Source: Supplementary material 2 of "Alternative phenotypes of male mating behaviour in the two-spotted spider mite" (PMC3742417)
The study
The authors film adult males of Tetranychus urticae around females in the last, quiescent moulting stage (teleiochrysalis), ask whether males differ in how they behave before mating, and compare the body measurements of males.

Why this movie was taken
It is one of four example films of male behaviour at a teleiochrysalis female, before the adult female emerges. It is an ordinary colour film through a microscope, one panel, with no staining, markers or labels; the mites were not genetically modified. For the main recordings, about 100 adult males and one teleiochrysalis were put on a piece of bean leaf 1.5 cm across; these example films were made with a colleague's help and may have used another set-up. The number of mites present, scale, frame interval and playback speed (real time or time-lapse) are not stated.

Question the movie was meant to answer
What does a male do at and around the teleiochrysalis female over time, and how does he behave if other mites come near?

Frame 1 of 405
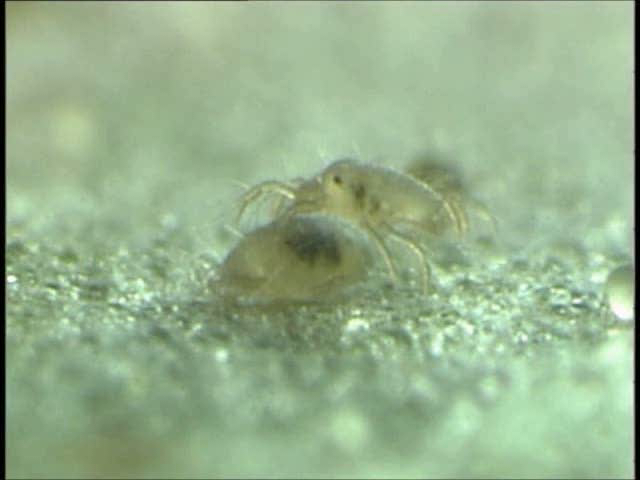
A male spider mite is stationed on a female that cannot yet mate, which fits precopulatory guarding. She is a teleiochrysalis, immobile while the adult forms beneath the old cuticle, and her rounded body rests on the leaf with dark gut contents showing through the translucent body wall. The male is slimmer, with a tapering rear, an eyespot and smaller dark gut patches. His front end and forelegs reach over her back, while his other legs stand beside her and hold his rear clear of the leaf.

In this species, other work shows that the first mating usually fathers most or all of a female's daughters; sons come from unfertilised eggs. Being present when she sheds her skin is therefore worth a long wait, and rivals are worth repelling. Males are known to find such females by scent, silk and touch, and to fight with forelegs and mouthparts.

The film tests whether this male stays, how he uses his body around her, and how he responds to intruders. A blurred dark body with leg-like processes behind his rear is probably another mite, but its sex and intent cannot be judged. One frame shows neither contest nor moult, and his posture alone cannot separate settled guarding from recent arrival or inspection.

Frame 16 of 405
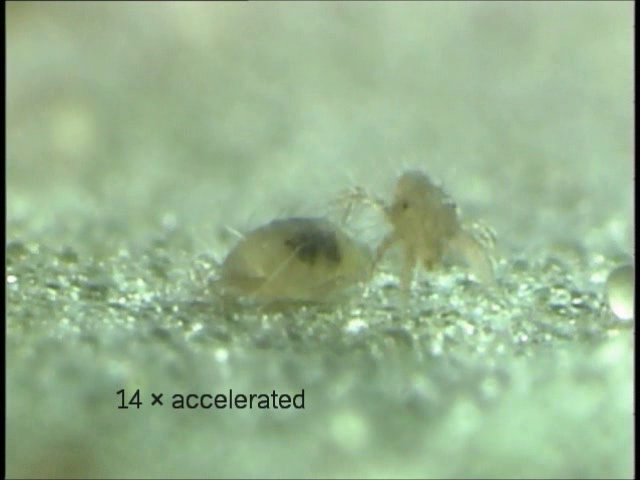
The male stays with the teleiochrysalis but abandons his still pose, turning toward a mite close behind him and then climbing down beside her. At first he hardly moves. He then lifts a foreleg and swings round, and midway through the turn the blurred body behind him resolves into a second mite with its legs spread toward his rear, the nearest one little short of him. One frame later it is gone from view, and he is turning to face where it stood, his rear legs still on her back. He lowers his front end toward the leaf and by the current frame stands on it at her side, facing roughly toward us, with blurred, probably moving legs reaching toward her.

The newcomer's closeness, his turn toward its side and its disappearance make a response to an intruder likelier than routine repositioning. Touch, leaf vibration or scent could have alerted him; no foreleg contact or fight is clear, and it may have left by itself. Keeping his legs on her while turning probably preserves touch contact. If a swap went unseen in the quick turn, this could be a different male.

The female remains quiescent, with no sign of moulting. The caption gives 14× acceleration, so these turns were slower in life.

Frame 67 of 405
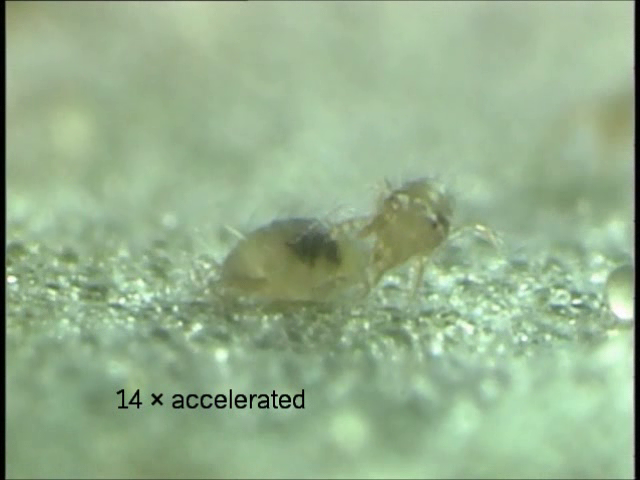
The male returns to the teleiochrysalis and resumes guarding, ignores one passing mite, then breaks off as a second passes close behind him. He climbs back from the leaf into his earlier pose, forelegs and front end over her back and rear held clear, and keeps it with small leg adjustments for rather more than half the interval. A dark, blurred mite crosses the near leaf during this time without a visible response. This return favours sustained guarding over a brief inspection, assuming he is the same male.

Another blurred mite then walks up from the far leaf and stops behind his front end. He lifts his forelegs and swings round to face away from her as it passes behind him and walks out of view beyond his old rear side, so he turns the way it went. He lowers his front toward the leaf with his rear still above her, then comes down and turns back with at least one leg on or near her back. In the last frames a blurred body, the same mite or another, enters on the side where the passer-by left.

This repeat of the earlier sequence strengthens the idea that he turns toward some neighbours, perhaps sensing vibration through leaf or silk, or scent. Neither contact nor fighting is visible, and the mites' distance and sex remain unknown. The female stays quiescent.

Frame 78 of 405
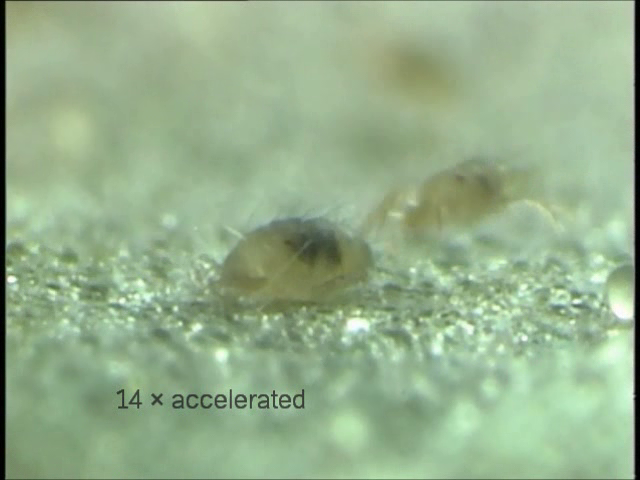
The male gives up contact with the teleiochrysalis and stands guard, or at least waits, on the leaf beside her while another mite lingers behind him. He draws his legs off her early in the interval and, by its middle, stands apart from her. He holds there almost in place, front end low and toward us, while the blurred neighbour, which has come closer, also pauses. Then both shift quickly: the neighbour is farther back, on the female's side, and the male is side-on and deeper on the leaf, probably with his front end toward her.

Leaving her unattended risks losing her, so the neighbour's nearness probably draws him off. But he does not clearly face it, which weakens my idea that he turns toward neighbours; scent or vibration could still alert him without facing it. No grappling is visible, so the neighbour's retreat cannot be credited to him. The female remains quiescent, her dark gut contents and outline unchanged.

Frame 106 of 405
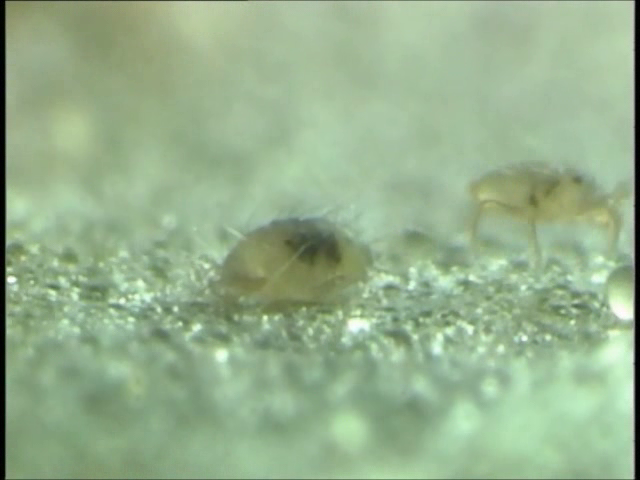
The male leaves the teleiochrysalis unattended and moves off across the leaf, the widest gap between them so far. He first faces her with forelegs spread and partly raised toward her, probably sampling touch or scent, though contact is not clear. He then reverses, forelegs lifted away from her, pauses facing us with one leg stretched to her side, and finally walks off on straightened legs, leaving almost a body length of open leaf between her and his rear.

The blurred neighbour disappears from behind him early on, before he turns, so no nearby rival explains his departure. He may be patrolling, following silk or scent, pursuing a mite out of view, or simply giving up; only a return would favour patrolling. My earlier suggestion that he was standing guard beside her is now weaker.

The female's outline and gut contents are unchanged, so no visible moulting step prompts his leaving. Quiescent, she cannot follow or hold him.

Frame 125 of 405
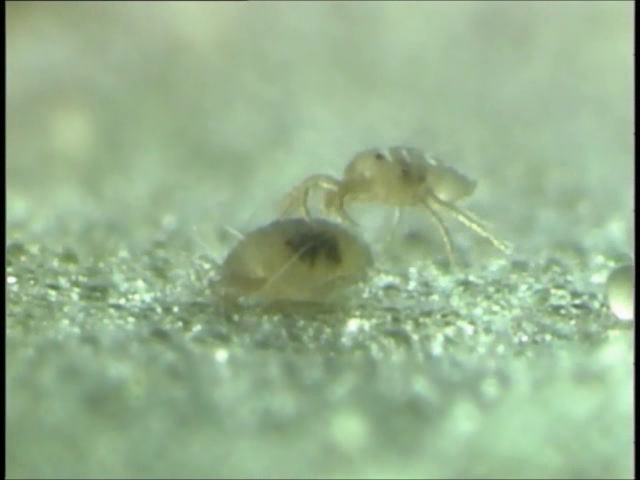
The male turns back and climbs onto the teleiochrysalis again, so his departure was a short excursion rather than desertion. He swings round, seen end-on midway, then walks straight to her with forelegs leading. At her side he first lowers his front end, with forelegs reaching toward her flank. He then rises and brings the forelegs over her back, ending with front end above her, rear raised and hind legs braced on the leaf, close to his original guarding pose.

This return favours patrolling, or a brief response to something out of view, over giving up, provided he is the same male. The low approach probably lets him check her by touch and contact chemicals before mounting, while her scent, silk or his memory of the route could guide him back.

No other mite is visible nearby, so returning needs no visible rival. The female remains quiescent, without a visible split in her cuticle.

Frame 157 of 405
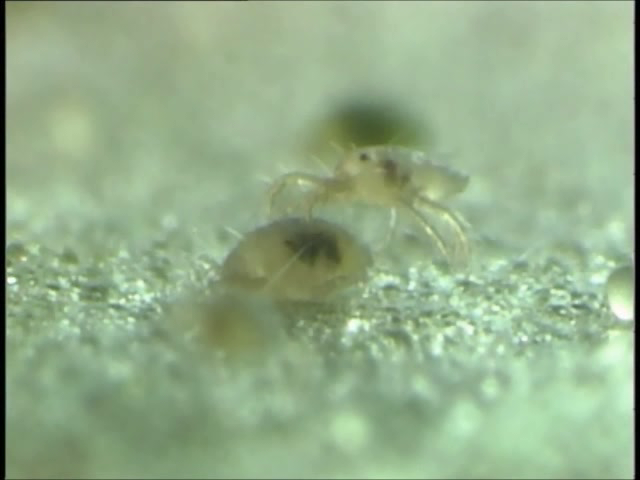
The male settles back into guarding and holds his post as two other mites approach, one from each side. He makes small leg adjustments on the teleiochrysalis, drawing in his outstretched hind leg, and then stays almost motionless with forelegs on her back. Meanwhile a small blurred body, probably a mite, advances across the near leaf toward her and stops beside her. A darker one appears beyond his rear and quickly passes behind him. Only as it passes does he shift, lowering his front end slightly and stretching his forelegs farther across her.

Staying put keeps him in touch with her and saves effort. His late reach may be the start of a response to either neighbour, through vibration or scent, or just another adjustment. So a mite in the vicinity does not automatically make him turn away; nearness or identity may matter. The darker one is about as long as the guard even with blur enlarging it, so it could be a well-fed male as easily as a female, and neither neighbour can be sexed. No contact with the male is clear, and the female remains quiescent.

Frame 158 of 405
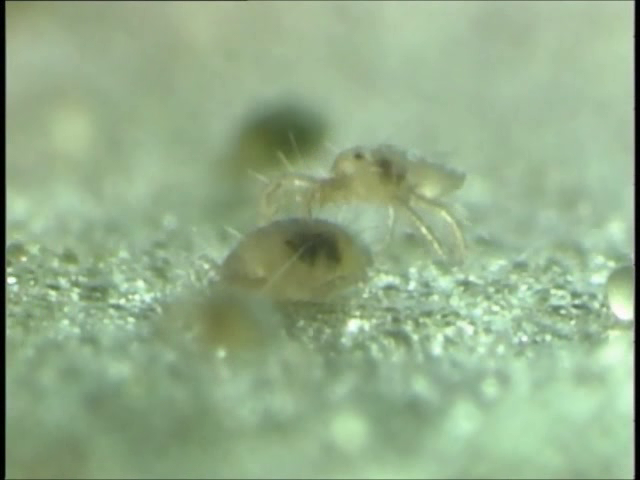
The male keeps guarding the teleiochrysalis while the darker mite walks on past the pair. In one frame step that mite moves from behind his back to beyond his forelegs, without visibly stopping or turning toward the female. So far this looks more like a passer-by than a challenger. It is no longer than the guard, and dark gut contents show only that it has fed, so it may be of either sex.

The male leans or slides slightly forward, with his forelegs still arched over her back and his hind legs braced on the leaf. This continues the reach he had just begun. It could be an early response to leaf vibration or scent from the neighbour, but the shift is small enough to be a routine postural adjustment. He neither turns away nor strikes, which supports the idea that a passing mite alone does not make him leave.

The smaller blurred body on the near side has barely moved, and the female remains quiescent.

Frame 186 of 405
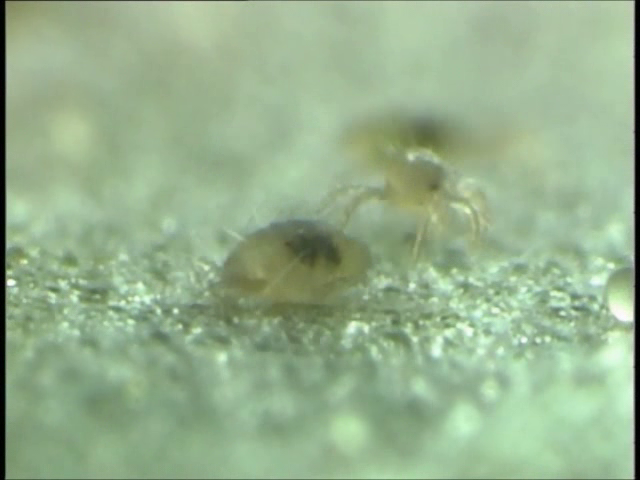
The male guards almost motionless for most of the interval, then swings off the teleiochrysalis in the same moment that another mite appears close by on the far side. During the still phase his forelegs stay over her back while the dark mite moves beyond her far side, a dark mite (perhaps the same one) lingers on the leaf there, and the smaller near-side body leaves her side and hurries off past his rear. He answers none of them, so his earlier forward reach was more likely a postural adjustment than the start of a defence.

The new mite is first seen beyond her, on his foreleg side, when he is already partly turned. It then moves along behind him while he turns the same way, its blurred body directly beyond him in the current frame, where he stands end-on at her flank with legs still extended toward her. Both change within a single frame step, so the order is lost; the coincidence suggests that this close arrival set off his turn, probably through leaf or silk vibration, scent or touch. The two overlap only in view, so contact and fighting cannot be judged. The female remains quiescent.

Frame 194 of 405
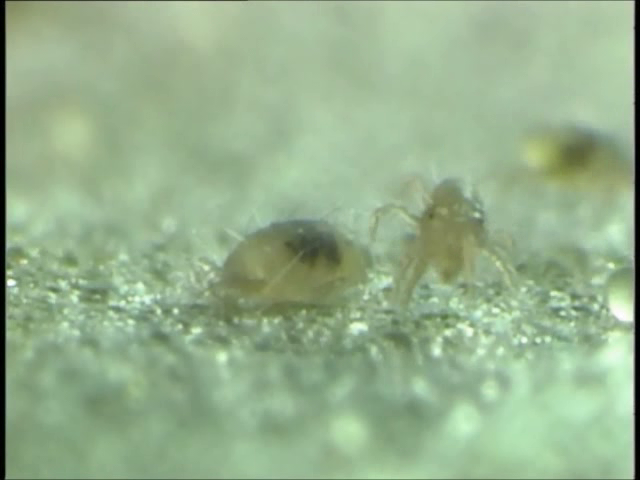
The male comes down beside the teleiochrysalis and turns without attacking, while the neighbour walks away. After a brief pause he stands side-on, front end away from her and rear legs still near her back. He then lowers his front, pivots and backs his body off her flank. He ends on the leaf facing us, eyespots on either side and mouthparts low, with one leg raised toward her but no clear contact.

The neighbour drifts off slowly as he turns, then moves much farther away in the last step. It stays blurred while he comes into focus, so their earlier overlap probably exaggerated its nearness. He never lunges or squarely faces it, which weakens the case for nearness as a trigger and for his having driven it off. He may be responding to leaf or silk vibration or scent, or making another routine check around her. The neighbour is dark with food but no longer than he is, so it may be another male or a female.

The female remains quiescent.

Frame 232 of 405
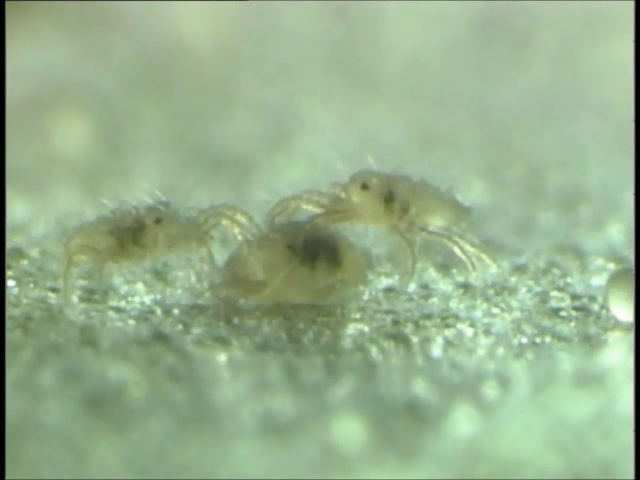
The male makes a second short excursion, then reclaims the teleiochrysalis just as a probable rival reaches her from the opposite side. He first turns toward her from farther back, forelegs lifted, and lowers his front end to her flank, probably checking her by touch and scent. He then swings away and stands end-on about a body length off, before walking back with forelegs lifted and mounting. Leaving and returning again supports patrolling, provided he is the same male.

The newcomer becomes visible only once his forelegs are lifted at her flank, so it did not visibly prompt his return. It walks straight up and places its forelegs at or over her edge. It is slim, about his size and in focus beside her, and it stops at her instead of walking past as earlier mites did, so it is probably a male drawn by her scent or silk.

The two now face each other across her, forelegs nearly meeting. The guard stays, with forelegs over her back and hind legs braced behind him. That could be defence or simply guarding posture; foreleg contact or fighting is not yet clear. She remains quiescent.

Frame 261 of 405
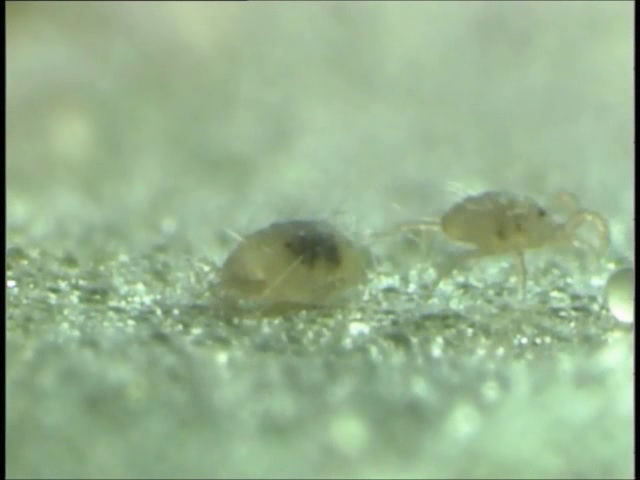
The guard and the newcomer escalate into an open contest over the teleiochrysalis, the first clear one in this film, and the guard probably ends it with a lunge across her back. Both rear up with forelegs raised and meeting or overlapping above her, while the newcomer still has one leg on her back. This supports reading it as a rival male: in this species fighting males raise and spread the first legs and strike, and may extend their stylets or attach silk to the opponent (PMC5513254). Strikes, stylets and silk cannot be made out here.

The newcomer then sinks low with one foreleg still out as the guard throws a foreleg high. In the next frame the slim, pale-bodied male is pitched forward over her toward the rival's side, rear up and a hind leg trailing behind, while a blurred body, probably the loser, already lies away on the near leaf. The blow itself, if there was one, falls between frames. He comes down at her flank facing where the rival stood, and the blurred body disappears without being chased far.

The remaining male turns back past her and ends beyond her other side, facing away with forelegs curled high and hind legs trailing toward her. His small, separate gut patches match the guard better than the darker newcomer, so he probably won, then resumed checking her surroundings. The female remains quiescent.

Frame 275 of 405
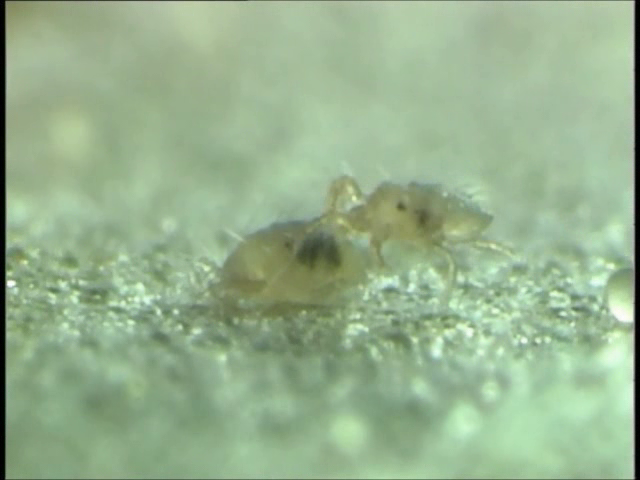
The remaining male cuts his post-contest excursion short and reclaims the teleiochrysalis. He first steps a little farther out, forelegs leading, then swings round through an end-on view to face her. He waits briefly with forelegs raised and waving toward her, then closes the gap and lays them over her back, hind legs braced on the leaf as in his earlier guarding pose.

This is the third out-and-back trip of about a body length, which strengthens patrolling over desertion. No rival is visible now, so this trip may have checked for the loser's return, though that is a guess. In spider mites, the foreleg tips carry touch and chemical sensors, so the raised legs probably sample her scent and silk before contact. His slim body and small gut patches still fit the original guard, without proving it.

The female remains quiescent. Her dark gut patch looks slightly altered, but his forelegs now partly cross it, so this is not evidence of moulting.

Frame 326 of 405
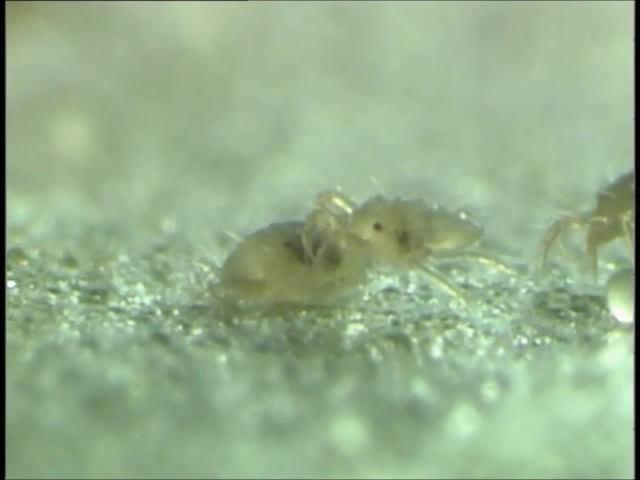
The male settles into a long undisturbed guarding spell, until another mite walks up behind him. He works his forelegs farther over the teleiochrysalis's back, rises briefly, then brings his front end lower and closer to her. His hind legs end stretched back on the leaf. This low, braced stance probably keeps him in touch and scent contact with her at little cost, and may make him harder to dislodge.

The newcomer comes into view in the last few frames, walks to a short distance behind his hind legs and halts there, forelegs toward him. It is fairly sharp, so unlike the blurred passers-by it is probably at nearly the same depth as the pair and truly near. Its dark body could belong to the rival returning, to another well-fed male or to a female; too little is visible to tell.

He has not turned during its approach and halt. He lowered himself and stretched his near hind leg before it came into view, so neither can be called a response, although earlier leaf vibration is possible. The female remains quiescent.

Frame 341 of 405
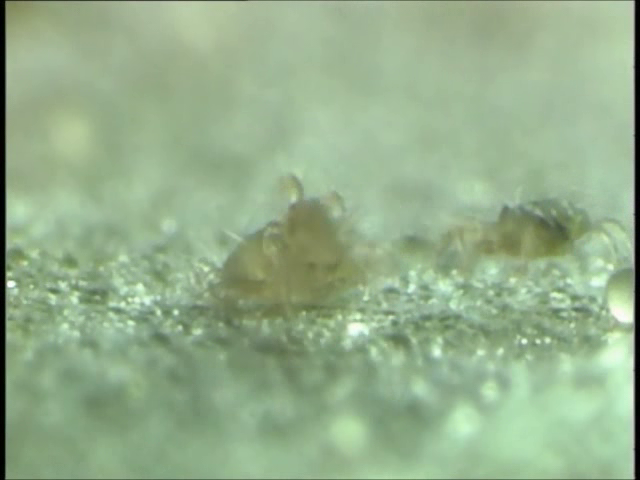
The guard reacts to the mite behind him, but only once it is within leg's reach. The newcomer walks up with forelegs sweeping ahead until a tip overlaps, and probably touches, his outstretched hind leg. In the next frames he draws his hind legs in under a lowered rear and lifts his front end, forelegs still over the teleiochrysalis. The newcomer follows, its foreleg tip again at his hind foot, and raises a foreleg; he swings quickly off his side-on pose and is now end-on against her, forelegs held high.

This order gives the best support yet for touch or very close range as a trigger, and partly revives nearness after the earlier doubts. Touch sensors on the leg hairs probably signal the approach, though leaf vibration or scent could contribute. The raised forelegs resemble the earlier contest, but his facing is unclear and no grappling is visible.

The newcomer has not retreated: it stands lower, legs reaching forward. Its body is about his length, which fits a male, but its gut is far more densely filled than the rival's separate patches were, so it is probably a different mite, and its sex is unproven. The female remains quiescent.

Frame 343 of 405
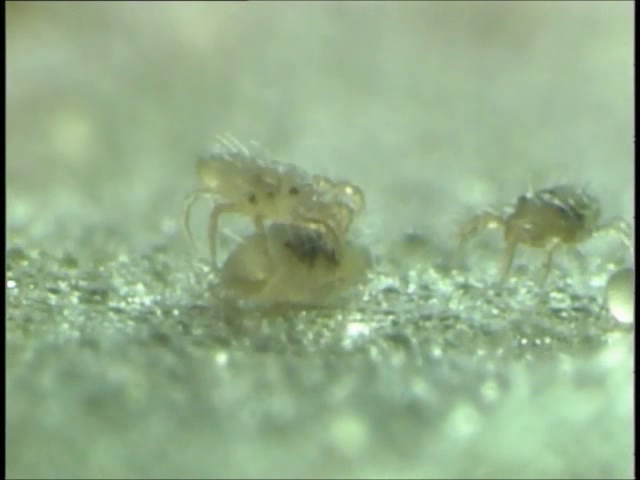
The guard completes a reversal on top of the teleiochrysalis and confronts the intruder, which then backs away. He had been guarding with his rear toward it. Now his front end points at it, his forelegs curl over the edge of her back nearest the intruder, and his body stays above her. This settles his unclear facing and is the clearest case yet of him turning toward a neighbour, which strengthens touch or very close range as the trigger.

The intruder first presses in, forelegs reaching almost to her edge. It then withdraws roughly half a body length as he rises on straightened legs, rear high. Standing tall probably advertises size and readiness to strike while still blocking access to her, and the retreat fits a threat settling the matter before grappling. Contact may have fallen between frames, though, and the intruder still faces the pair, so it may try again.

The female remains quiescent; her gut patch is visible again, with no split in her cuticle.

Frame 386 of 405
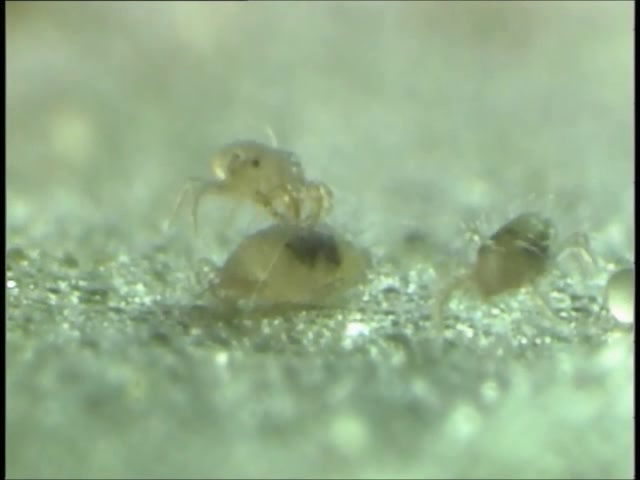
The confrontation cools into a standoff: the guard keeps the teleiochrysalis while the intruder waits about a body length away. He first leans down over her, stretching his forelegs past her edge toward the intruder, which turns partly aside to face us instead of answering. That reach may be a threat or an attempt to sample the rival by touch or scent, but it does not get there.

He then briefly backs off, forelegs lifted from her and body deeper on the leaf, yet soon replaces them on her back. He ends with rear high and forelegs gathered over her. Not chasing probably keeps her covered, since pursuit would leave her open to another male.

The intruder pauses, then moves again with its front end low, toward the near leaf and slightly closer to her. It may be circling for another approach or simply walking on. Its withdrawal was therefore not a full retreat, and neither its sex nor motive is settled. The female remains quiescent.

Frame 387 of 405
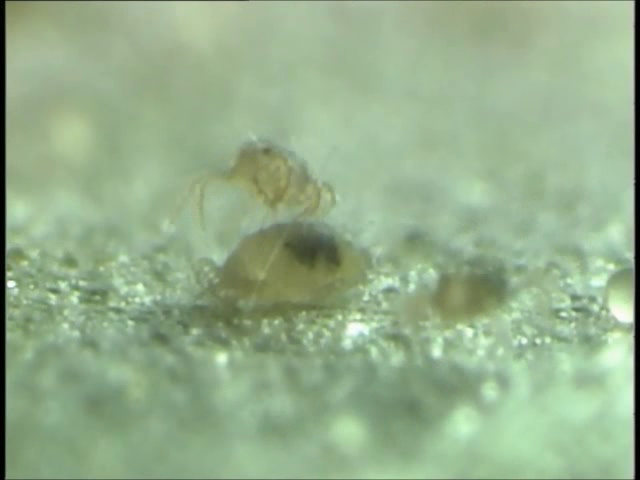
The intruder stops waiting and sets off across the near leaf, so the standoff is breaking up, but its goal is unclear. In a single frame step it drops lower and comes to within about half a body length of the teleiochrysalis's edge in view, a blurred leg or front end leading. Its course runs toward us as well as toward her side, and it blurs as it goes, which fits walking onto leaf nearer to us at least as well as closing in on her. One step cannot separate another approach from simply walking on.

The guard stays over her. His body turns more end-on and looks shorter, and his forelegs curl above the edge on the intruder's side. He may be bracing to block or strike, but both mites move within the same step, so the shift cannot be called a response. They are clearly not touching, so any trigger would have to be vibration, scent or perhaps sight.

The female remains quiescent.

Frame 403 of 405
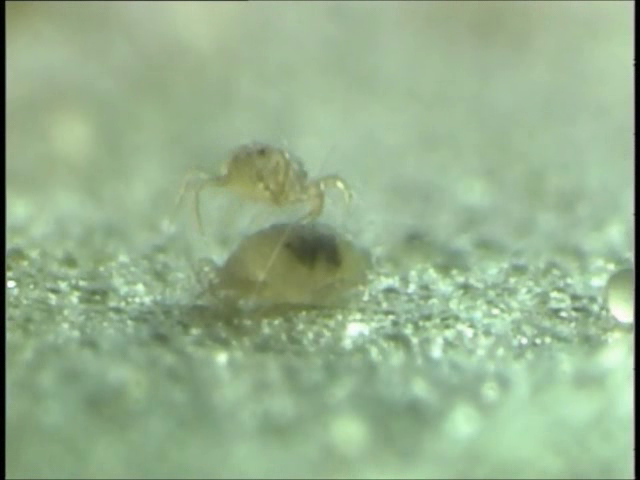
The guard keeps the teleiochrysalis, and the intruder leaves without another contest. Rather than pressing toward her, it crosses the near leaf in front of her, pauses or slows beyond her flank, then walks out of view, so it was passing her and not making another approach. Its blur puts it nearer to us than the pair, so it probably never came within leg's reach.

The guard does not turn to follow it. He stays over her, his forelegs still toward the side it came from, which fits touch or very close range as the stronger trigger. Once it has gone, he briefly raises his rear, then levels his body and stretches a foreleg outward above her, probably sampling scent or readjusting his stance.

Skipping pursuit probably saves effort and keeps her covered. She remains quiescent, with no split in her cuticle, so the film nears its end with guarding sustained and no moult or mating shown.

